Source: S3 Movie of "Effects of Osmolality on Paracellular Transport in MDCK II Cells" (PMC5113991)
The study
The authors change the osmolality of the solution on the apical or basal side of cultured dog kidney epithelial cells (MDCK II) grown on filters. They measure ion movement through the paracellular pathway, and examine tight junction proteins and the cell surface by light and electron microscopy.

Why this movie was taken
It follows a tight junction protein in live cells after an osmotic change. The cells are a stable MDCK II clone expressing dog claudin-2, a tight junction channel protein, tagged with the fluorescent protein Venus (the single grey channel; brighter means more Venus-claudin-2). They were grown for 6 days on the reverse side of a Transwell filter. In the 'apical hyposmotic' condition, apical NaCl is halved with no sucrose added to restore osmolality. Imaging began immediately after the change, at 37°C with a 60× lens, one frame every 30 s for 30 min (61 frames). The printed clock, 00:00 to 00:30, fits hours:minutes. Single panel, no scale bar. S2 Movie shows the same condition; S1 Movie is the 'apical isosmotic' comparison.

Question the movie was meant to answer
Does the claudin-2 signal at cell-cell contacts change during 30 min of apical hyposmolality, and if so where, when and how?

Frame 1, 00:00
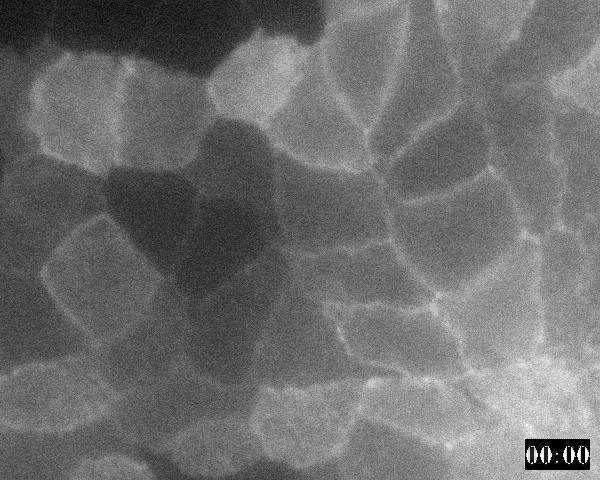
The system is a kidney tubule-type epithelium whose cells are sealed to one another near their apical edge by tight junctions. Claudin-2 is one of the junction's strand-forming proteins. In other work it forms pores between neighbouring cells that pass small cations and water, making MDCK II layers electrically leaky. Halving apical NaCl without replacing the osmolytes should draw water into the cells across the apical membrane and through the layer toward the basal side, while also setting up a salt gradient across the junctions. The test is whether cell swelling, or the response to it, reorganises claudin-2 at contacts.

At this first time point the layer still looks like a joined sheet. Venus-claudin-2 traces thin, nearly continuous, gently wavy borders around polygonal cells, strongest at several points where three or more cells meet. A diffuse signal also fills the cell outlines, probably claudin in vesicles and other membranes plus out-of-focus light. Expression varies widely even within this clone: bright cells abut a dim group whose shared borders are barely visible, so changes there will be hard to read. The darkest region at the edge probably holds low-expressing or out-of-focus cells. No swelling or junction remodelling can be judged yet; this frame is the baseline.

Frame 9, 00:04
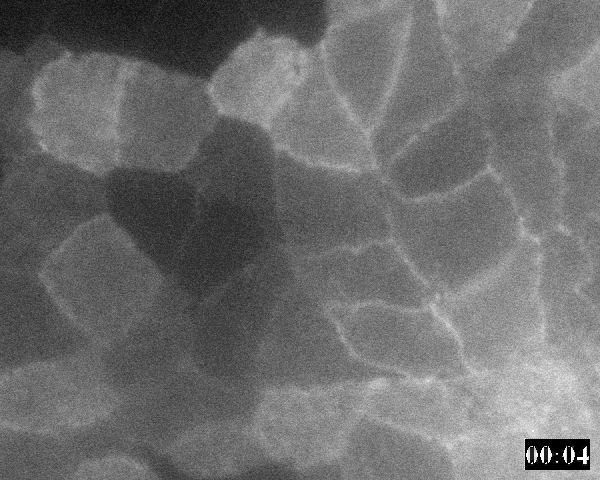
The epithelium is keeping its claudin-2 junctions through the first four minutes of apical dilution. Cells hold the same neighbours, and Venus-claudin-2 still lines most contacts with no general loss or gain, so any early water entry has not dismantled the junctions.

The changes are local and small. At one bright multicellular corner, the compact claudin-2 patch becomes looser, with small spots beside it, while the contact leading away from it stays continuous and looks smoother. The border running from that corner toward the dim cells becomes slightly wavier, so slack is being redistributed rather than simply pulled out, and there is no clear increase in cell area.

In the bright cell beside the darkest region, a faint claudin-poor spot shows near the margin at about 00:02 to 00:03 and has almost gone by 00:04. It is too weak and brief to interpret alone.

Among the bright cells on the lower side of the field, borders blur and a narrow dark cleft between cells gradually fades. Cells bulging sideways or upward could produce this, but so could a focus shift, since nearby cell edges soften too. It is therefore not yet evidence that claudin-2 has left those contacts.

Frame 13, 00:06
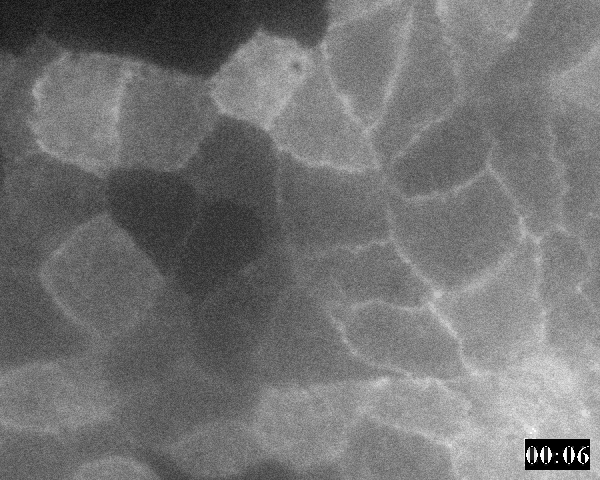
The epithelium is still holding its claudin-2 belt together, with the same neighbours and no general loss of Venus-claudin-2 from contacts. At the multicellular corner that had loosened, the scattered claudin-2 gathers back into a compact spot over about two minutes, while the contact leading away stays continuous and slightly smoother. The earlier loosening was therefore not the start of disassembly. Claudin-2 at this corner is probably being rearranged as pull on the meeting contacts shifts, though small focus changes could contribute.

The faint spot near the margin of the bright cell beside the darkest region returns and becomes a distinct small round pocket by 00:06. It excludes claudin-2 signal, so it may be a fluid-filled bleb or distension at the contact, or a vacuole just inside it, fed by water entering from the dilute apical side. In other work, an osmotic gradient of this direction makes MDCK II cells form blebs between tight junction strands [PMC6678979]. One spot cannot establish that link here. Clear cell swelling is still not visible.

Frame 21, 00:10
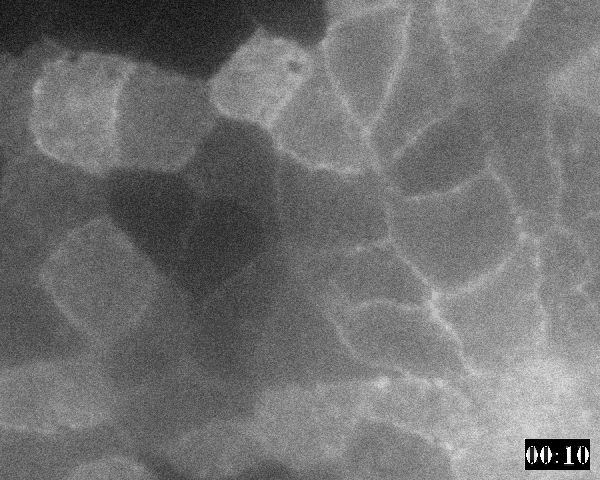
The cells seem to be taking up or trapping fluid while their claudin-2 belt stays connected. The dark pocket in the bright cell beside the darkest region widens by about half and becomes irregular, and a second small one appears by 00:10 at the outer margin of another bright cell. Growth and recurrence make a chance dark speck less likely. Both lie at cell margins, which fits blebs or distended contacts at least as well as vacuoles, probably linked to osmotic water entry, though without a membrane or fluid marker that remains a guess.

Claudin-2 is also being rearranged locally. The bright patch at the outer end of the border between the paired bright cells breaks up by about 00:08 and begins to re-form by 00:10, and at the bright multicellular corner the compact spot draws out into an elongated patch along the contact. Several wavy contacts become smoother, and one tapered cell's sides bow outward slightly, which fits swelling or tension taking up slack in the junctional belt. Neighbours do not change. Some contacts look fainter and more broken by 00:10, but the whole view softens around 00:09, so claudin-2 loss is not established.

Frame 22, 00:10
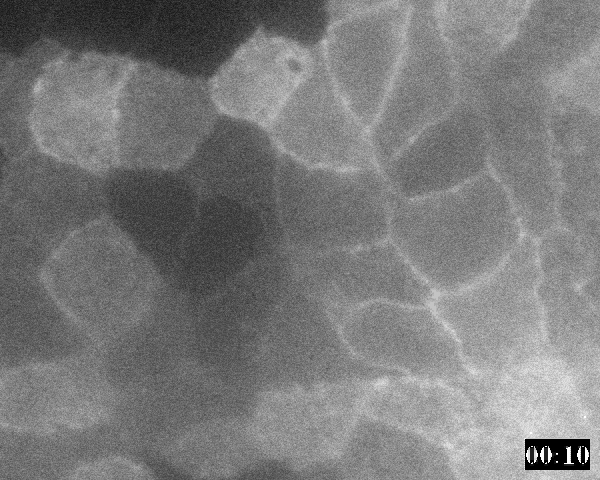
The epithelium keeps its claudin-2 belt intact over this short interval, within the same clock minute. The contacts that looked faint or broken just before, including the left side of the rounded cell below the bright multicellular corner and the borders among the dim cells, can be followed as lines, but their claudin-2 contrast has changed by only a few per cent. Neither the apparent break nor its repair is a junction event; grainy signal and a slightly soft focus around 00:09 to 00:10 explain both.

At the bright corner, the elongated claudin-2 patch looks a little shorter and less beaded, while the contact leading away stays continuous. So small a change in one half-minute does not show claudin-2 spreading along the junction.

The dark pocket in the bright cell beside the darkest region persists without clear growth. The second pocket is slightly less distinct, which weakens the case that pockets are spreading. Cells keep their neighbours and do not measurably enlarge, so any swelling remains subtle in this view.

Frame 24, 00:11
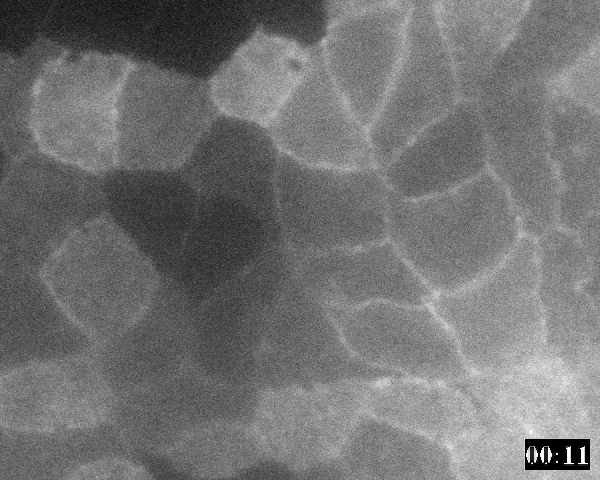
The epithelium keeps a connected claudin-2 belt and the same neighbours through this minute, with no clear sign of swelling or of claudin-2 leaving the contacts. Borders of the bright lower-side cells, of the dark cell above the large polygonal cell and of the rounded cell below the bright corner gain a little contrast together, whereas borders among the dim cells do not. A modest focus change across an uneven sheet is likelier than fresh claudin-2 delivery.

Between the bright cells on the lower side, the narrow dark cleft returns within about 30 s and stays. Its earlier fading was therefore probably focus or a shift in how the cells overlap, not lasting closure.

The pocket in the bright cell beside the darkest region holds its size, while the one at the outer margin of the other bright cell becomes darker and easier to see. The second is thus beginning to enlarge while the first pauses, so the two are not filling in step. Below the bright corner, the contact changes too little to establish remodelling.

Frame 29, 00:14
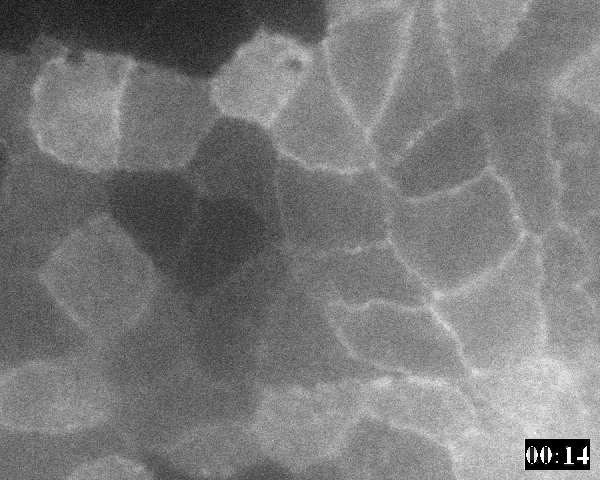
Fluid is probably collecting at the outer margin of the bright cell with the second pocket, while the epithelium keeps its claudin-2 belt connected and its neighbours unchanged. That pocket gradually deepens into a distinct dark notch interrupting the cell's bright rim, and the one in the bright cell beside the darkest region widens slightly. This strengthens the case for fluid-filled pockets at the contacts, although retraction of the cell margin could also produce the notch.

Contacts do not change together. The border running from the bright corner toward the dim cells and the one beneath the bright wedge-shaped cell are slightly wavier, whereas the contact leading down from the corner stays fairly straight and continuous. Simple swelling that steadily stretches the whole belt would not predict this mixture. Local tension may be shifting, perhaps through the actomyosin attached to the junctions, which is not labelled here, but these changes are small.

The borders of the dark cell above the large polygonal cell hold their claudin-2 signal, so no loss is evident there.

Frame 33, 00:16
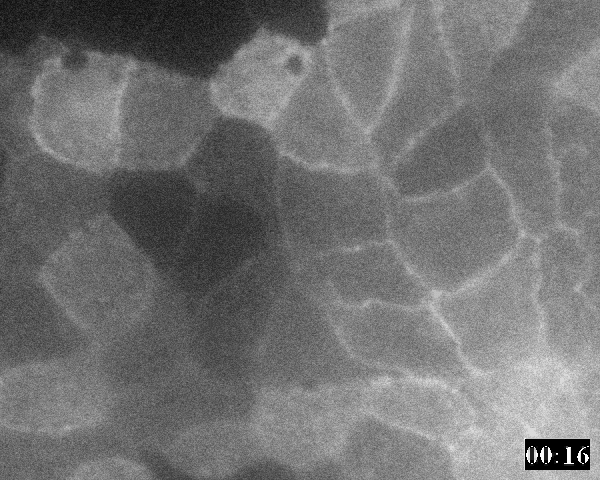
The two cells bordering the darkest region are probably accumulating fluid in expanding pockets, while the claudin-2 belt stays connected and the cells keep their neighbours. Both pockets enlarge over about two minutes. The one in the bright cell roughly doubles its visible area, going from a small smudge to a crisp, round dark spot, and the notch at the other bright cell's outer margin becomes deeper and rounder. Growth in both cells, with rounding, fits pockets inflating under pressure better than simple margin retraction, at least for the inner one.

A smaller dark indentation also appears at the margin of a bright lower-side cell, where it borders its dimmer neighbour. Three such structures at the margins of separate cells fit blebs or fluid-distended contacts well. Osmotic water flow is a likely driver, though neither the fluid nor the enclosing membrane is labelled.

Below the bright corner, the contact stays continuous and fairly straight. The dim cells' shared borders remain too faint to judge.

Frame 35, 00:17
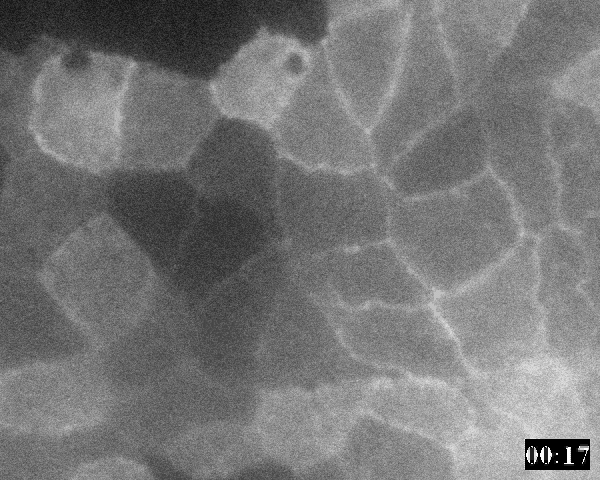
The pockets keep enlarging through this minute, more slowly than before, while the epithelium holds its neighbours, Venus-claudin-2 still lines the contacts and no cell clearly enlarges. The pocket in the bright cell beside the darkest region widens a little further, the notch in the other bright cell reaches slightly deeper, and the small indentation at the bright lower-side cell's margin persists. If osmotic water entry feeds them, filling has not yet reached balance.

The dim cells' shared borders, too faint to judge in the last note, can now be traced as thin lines. They sharpen along with contacts across the rest of the sheet after a briefly softer view, so focus is a better explanation than new claudin-2 delivery. These low-expressing cells have therefore probably kept their junctions as well.

Below the bright corner, the contact stays continuous and fairly straight, while the border running from that corner toward the dim cells remains wavy. Slack still differs between adjoining contacts, which suggests locally set tension rather than uniform stretching by swelling.

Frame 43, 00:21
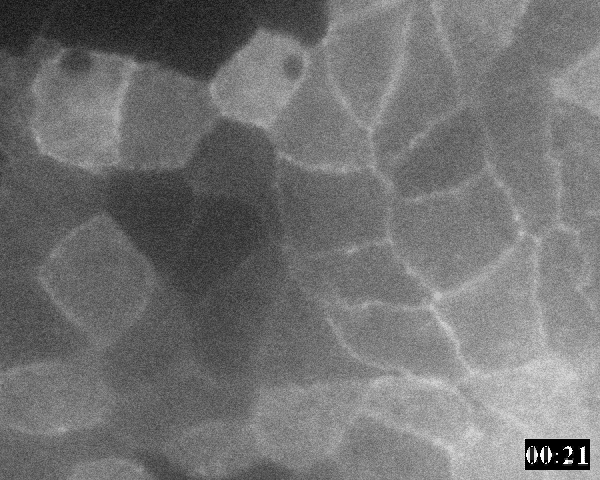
The epithelium stays joined while its pockets follow separate courses. The inner pocket keeps widening until about 00:20, to roughly a fifth of a cell's width, and becomes slightly oval. The notch deepens a little until about 00:19 and then holds. The small indentation at the bright lower-side cell's margin closes over the same minutes, and Venus-claudin-2 signal returns there. One contact-side pocket can therefore empty or collapse while others fill, which points to local control rather than a single sheet-wide response. Volume regulation could slow the filling, but it is not measured here.

On the contact above the cell that lies just over the rounded cell, a small claudin-2 spot, brighter since about 00:16, persists. Claudin-2 may be collecting at that point on the junction.

At 00:21 borders soften in every part of the sheet at once, including the bright lower-side cells and the dim cells. That is a brief focus change, not claudin-2 moving between contacts. The diamond-shaped cell shows no measurable rounding or enlargement, and the bright corner still joins continuous contacts.

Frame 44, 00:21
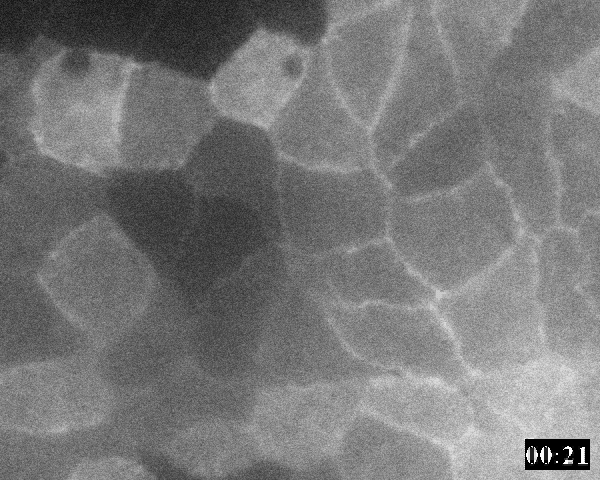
The epithelium shows no new junction remodelling over this half-minute. Cells keep their neighbours, and Venus-claudin-2 still lines the contacts. Borders among the dim cells and the rims of the pocketed bright cells look crisper, and contacts in the rest of the sheet recover slightly in the same direction. A general return toward focus explains this better than claudin-2 moving between contacts.

The bright corner keeps its claudin-2 spot at about the same strength, so the softer view had not reflected loss. The diamond-shaped cell keeps its shape, with no measurable swelling. The notch and the inner pocket both persist without growth, and the inner one remains soft-edged and may have reached its largest size.

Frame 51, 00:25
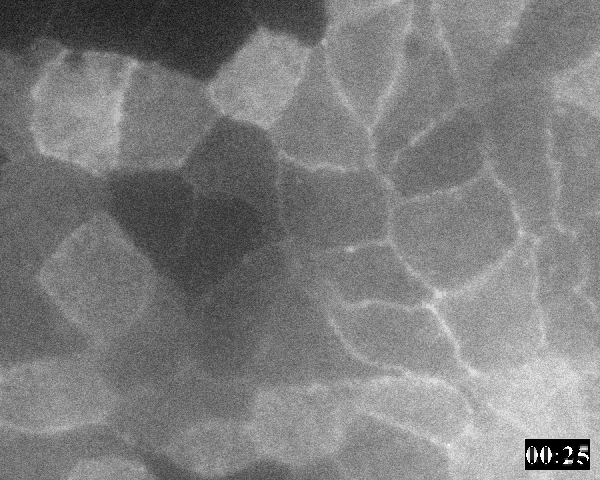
The two pocketed cells are losing their pockets, one after the other, while the claudin-2 belt stays connected and neighbours stay the same. The inner pocket shrinks steadily from about 00:22, is a faint remnant by 00:24, and is gone by 00:25. The notch in the other bright cell stays nearly full-sized until 00:24, then begins to shrink and fade. The staggered timing argues against a single focus shift. If these are blebs or distended contacts, their fluid has probably drained or the membranes have been drawn back; neither step is visible here. The pockets therefore look transient rather than cumulative damage.

In a cell beside the tapered cell, a faint dark smudge lies against their shared contact and becomes a small clear spot by 00:24 to 00:25, so a new pocket is probably opening.

At the bright corner, claudin-2 marks two neighbouring points where contacts meet, and the lower one brightens. The separate claudin-2 spot on the contact beyond the corner also strengthens slightly. Claudin-2 is being redistributed locally within a continuous belt.

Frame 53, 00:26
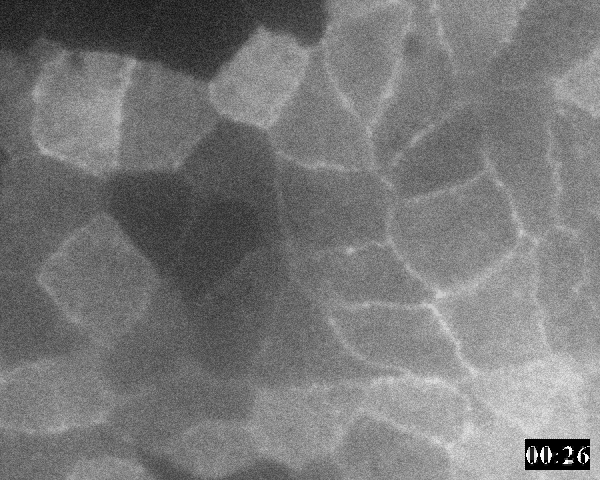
The epithelium keeps its claudin-2 belt connected and its neighbours unchanged, with a small local adjustment at the bright corner. The two claudin-2 spots there become less distinct by 00:26, while the wavy contact running from the corner toward the dim cells straightens and stays continuous. A shift in junctional tension could pull out this slack and spread the claudin-2 along the contacts, though focus may contribute to the fading spots.

The notch in the other bright cell remains as a small dark remnant without refilling or fully closing, and the inner pocket in the bright cell beside the darkest region has not returned. The spot beside the tapered cell is now enlarging, which makes it a real new pocket. The shared contact, lying directly against it, bends toward the tapered cell and carries less Venus-claudin-2 there. The new pocket therefore probably pushes on the junction itself.

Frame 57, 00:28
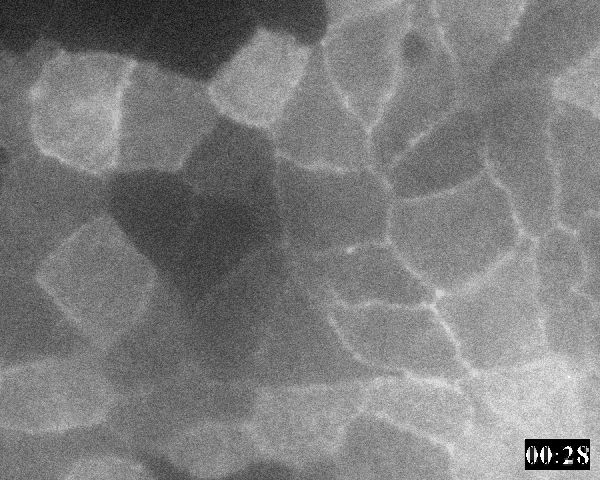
The new pocket in the cell beside the tapered cell is inflating quickly while the last of the earlier ones closes. It grows over about two minutes from a small spot to a round dark pocket about a fifth of a cell wide, tucked against the shared contact. Meanwhile the remnant notch in the other bright cell fades over about a minute and a half, and the cell's smooth margin is restored by 00:28. Opposite changes in different cells suggest that each pocket fills and empties on its own schedule, as expected if they are transient blebs or fluid-distended contacts. Neither membrane nor fluid is labelled, so that remains probable rather than shown. Pocket formation has therefore not ended, even if the first cells have recovered.

The contact beside the new pocket bows toward the tapered cell, and its Venus-claudin-2 line is only about half as strong there as before the pocket formed. The junction is locally displaced or stretched, or carried out of the focal plane, while the rest of the belt stays connected and neighbours do not change. The bright corner shows no clear change.

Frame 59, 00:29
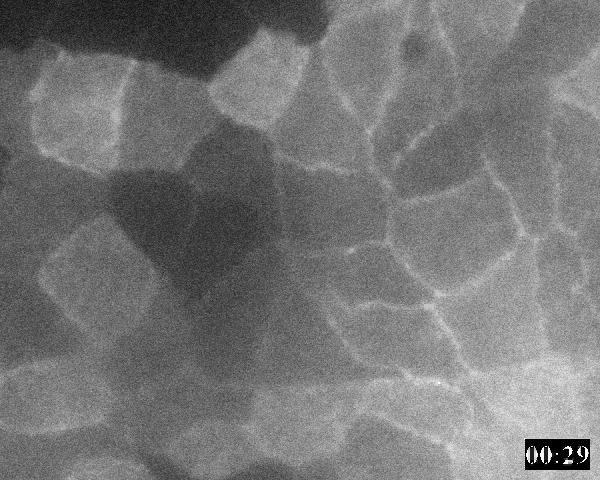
The epithelium changes little over this interval: cells keep their neighbours and Venus-claudin-2 still lines their contacts. The new pocket in the cell beside the tapered cell persists as a rounded dark spot, slightly crisper by 00:29 but not clearly wider. Its rapid inflation has therefore slowed or paused. If it is fluid-filled, water entry and removal may be nearly balanced for now. The contact against it remains bowed toward the tapered cell and locally faint, so the junction has not recovered its earlier line. The two earlier pockets stay closed.

At the bright corner, the compact claudin-2 spot fades by 00:29, but contacts across the whole sheet soften at the same time, so focus explains this better than claudin-2 spreading along the junction. Other contacts show no clear change in slack.

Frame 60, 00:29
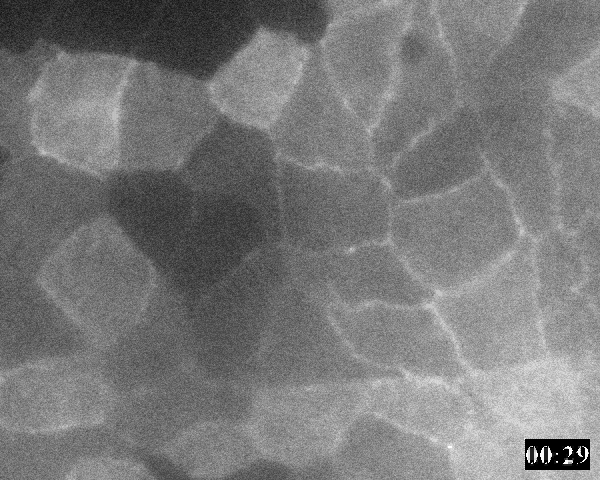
The epithelium shows no new junction remodelling in this half-minute. Cells keep their neighbours and Venus-claudin-2 still lines their contacts. Several borders among the dim cells become a little easier to trace, and the far side of the sheet gains slightly too, as a soft view begins to recover. This fits a small focus change better than claudin-2 delivery. It also shows that these weakly labelled cells still have claudin-2 at their edges almost 30 minutes after the dilution.

The pocket in the cell beside the tapered cell is still present with no measurable change in size beyond its frame-to-frame wobble, so there is no sign yet that it is emptying. The two earlier pockets stay closed. So far the cells' response has been local, transient pockets and shifting slack within a belt that stays connected, with no sign of general claudin-2 disassembly.

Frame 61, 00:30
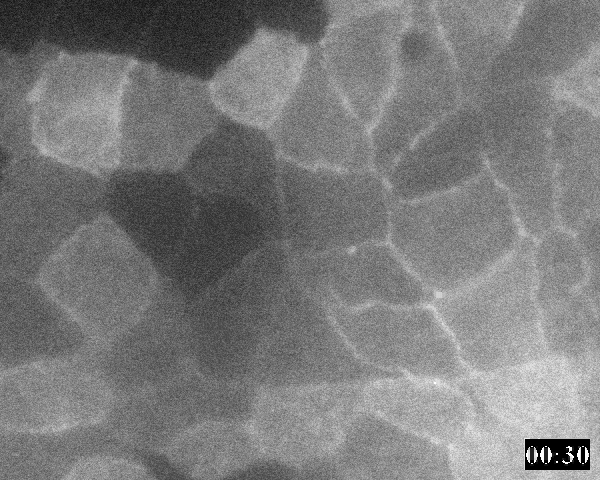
The epithelium reaches 30 minutes with its claudin-2 belt connected and its neighbours unchanged. The pocket in the cell beside the tapered cell remains a distinct, round dark spot, at or near its largest size, and the contact against it is still bowed and faint. The two earlier pockets stay closed.

At the bright corner, Venus-claudin-2 appears more compact again while the meeting contacts stay continuous. The separate spot on the contact beyond the corner, which has strengthened since about 00:16, is still there.

Over the whole movie, apical dilution caused no evident general loss of claudin-2 from contacts. It was accompanied by local rearrangement and by transient claudin-poor pockets at cell margins, probably blebs or fluid-distended contacts. In other work, an osmotic gradient of this direction produces blebs between tight junction strands in MDCK II cells [PMC6678979]. Linking the pockets to osmolality needs the isosmotic comparison, and pore function cannot be judged from this signal.

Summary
MDCK II cells are sealed near their apical edge by a tight junction belt in which claudin-2, in other work, forms cation- and water-permeable pores. Diluting the apical side should drive water into the cells and across the layer toward the basal side. Venus-claudin-2 traced a connected belt throughout, and cells kept their neighbours without clear enlargement.

The main response was a series of round, claudin-poor pockets at cell margins. One was distinct by 00:06, widened until about 00:20 and was gone by 00:25. A second appeared by 00:10, grew until about 00:19, held until 00:24 and closed by 00:28. A smaller one opened at a bright lower-side cell around 00:14 and closed by about 00:21. A fourth appeared faintly from 00:22, inflated from 00:24 to 00:28 and persisted at 00:30, when the contact against it was bowed and about half as strong in claudin-2. The larger ones reached about a fifth of a cell's width. They are probably blebs or fluid-distended contacts: an osmotic gradient of this direction makes MDCK II cells form blebs between tight junction strands [PMC6678979].

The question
Yes, locally. Claudin-2 shows no general loss from contacts: their contrast against the surrounding cells does not fall. The signal changes where pockets form at cell margins, from about 00:06 onward, each opening over minutes and most closing again. The companion hyposmotic movie shows the same low-signal circles at contacts, whereas the isosmotic movie shows none that grow and vanish in this way. This supports osmolality as the cause, with only one isosmotic movie for comparison.

Straightening is weaker evidence. A minority of contacts end straighter, including the one leading down from the bright corner, the border between the paired bright cells and a still wavy border on the far side. Most do not change, and waviness comes and goes in others. Several contacts also straighten in the isosmotic movie, although its focus improves too. Other work does report a change from zigzag to straighter contacts under this gradient [PMC6678979]. Focus shifts and unequal expression limit judgement of small intensity changes.

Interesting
1. Pockets inflate, stall and close at different times in different cells, suggesting local control. I am confident that they are transient and lie at cell margins, but less sure whether they are blebs, distended contacts or nearby vacuoles. In the companion Lifeact movie under the same condition, round actin-bright spots flare and vanish at contacts, so actin may gather at such structures and help retract them. Two-colour imaging of claudin-2 and actin, with a fluid tracer and confocal z-stacks, would test this.

2. The last pocket displaces its contact toward the neighbouring cell, and claudin-2 there becomes faint. Pressure could stretch the junction, or the contact could tilt out of focus. Confidence in the bowing is good; its cause is open. In other work, blebs and contact-shape changes are absent in claudin-2 knockout cells [PMC6678979], so water or ion flow through claudin-2 pores may be needed. Imaging a pore-blocked claudin-2 would test that.

3. Claudin-2 also redistributes within the belt. The patch at the end of the border between the paired bright cells breaks up by 00:08 and re-forms by about 00:12, and a spot on the contact beyond the bright corner strengthens from about 00:16 and lasts. This could reflect strand rearrangement or claudin-containing vesicles at the junction. I am fairly confident of these two, less so of the corner's small flickers, which partly follow focus. Photobleaching recovery and an endosome marker would help.

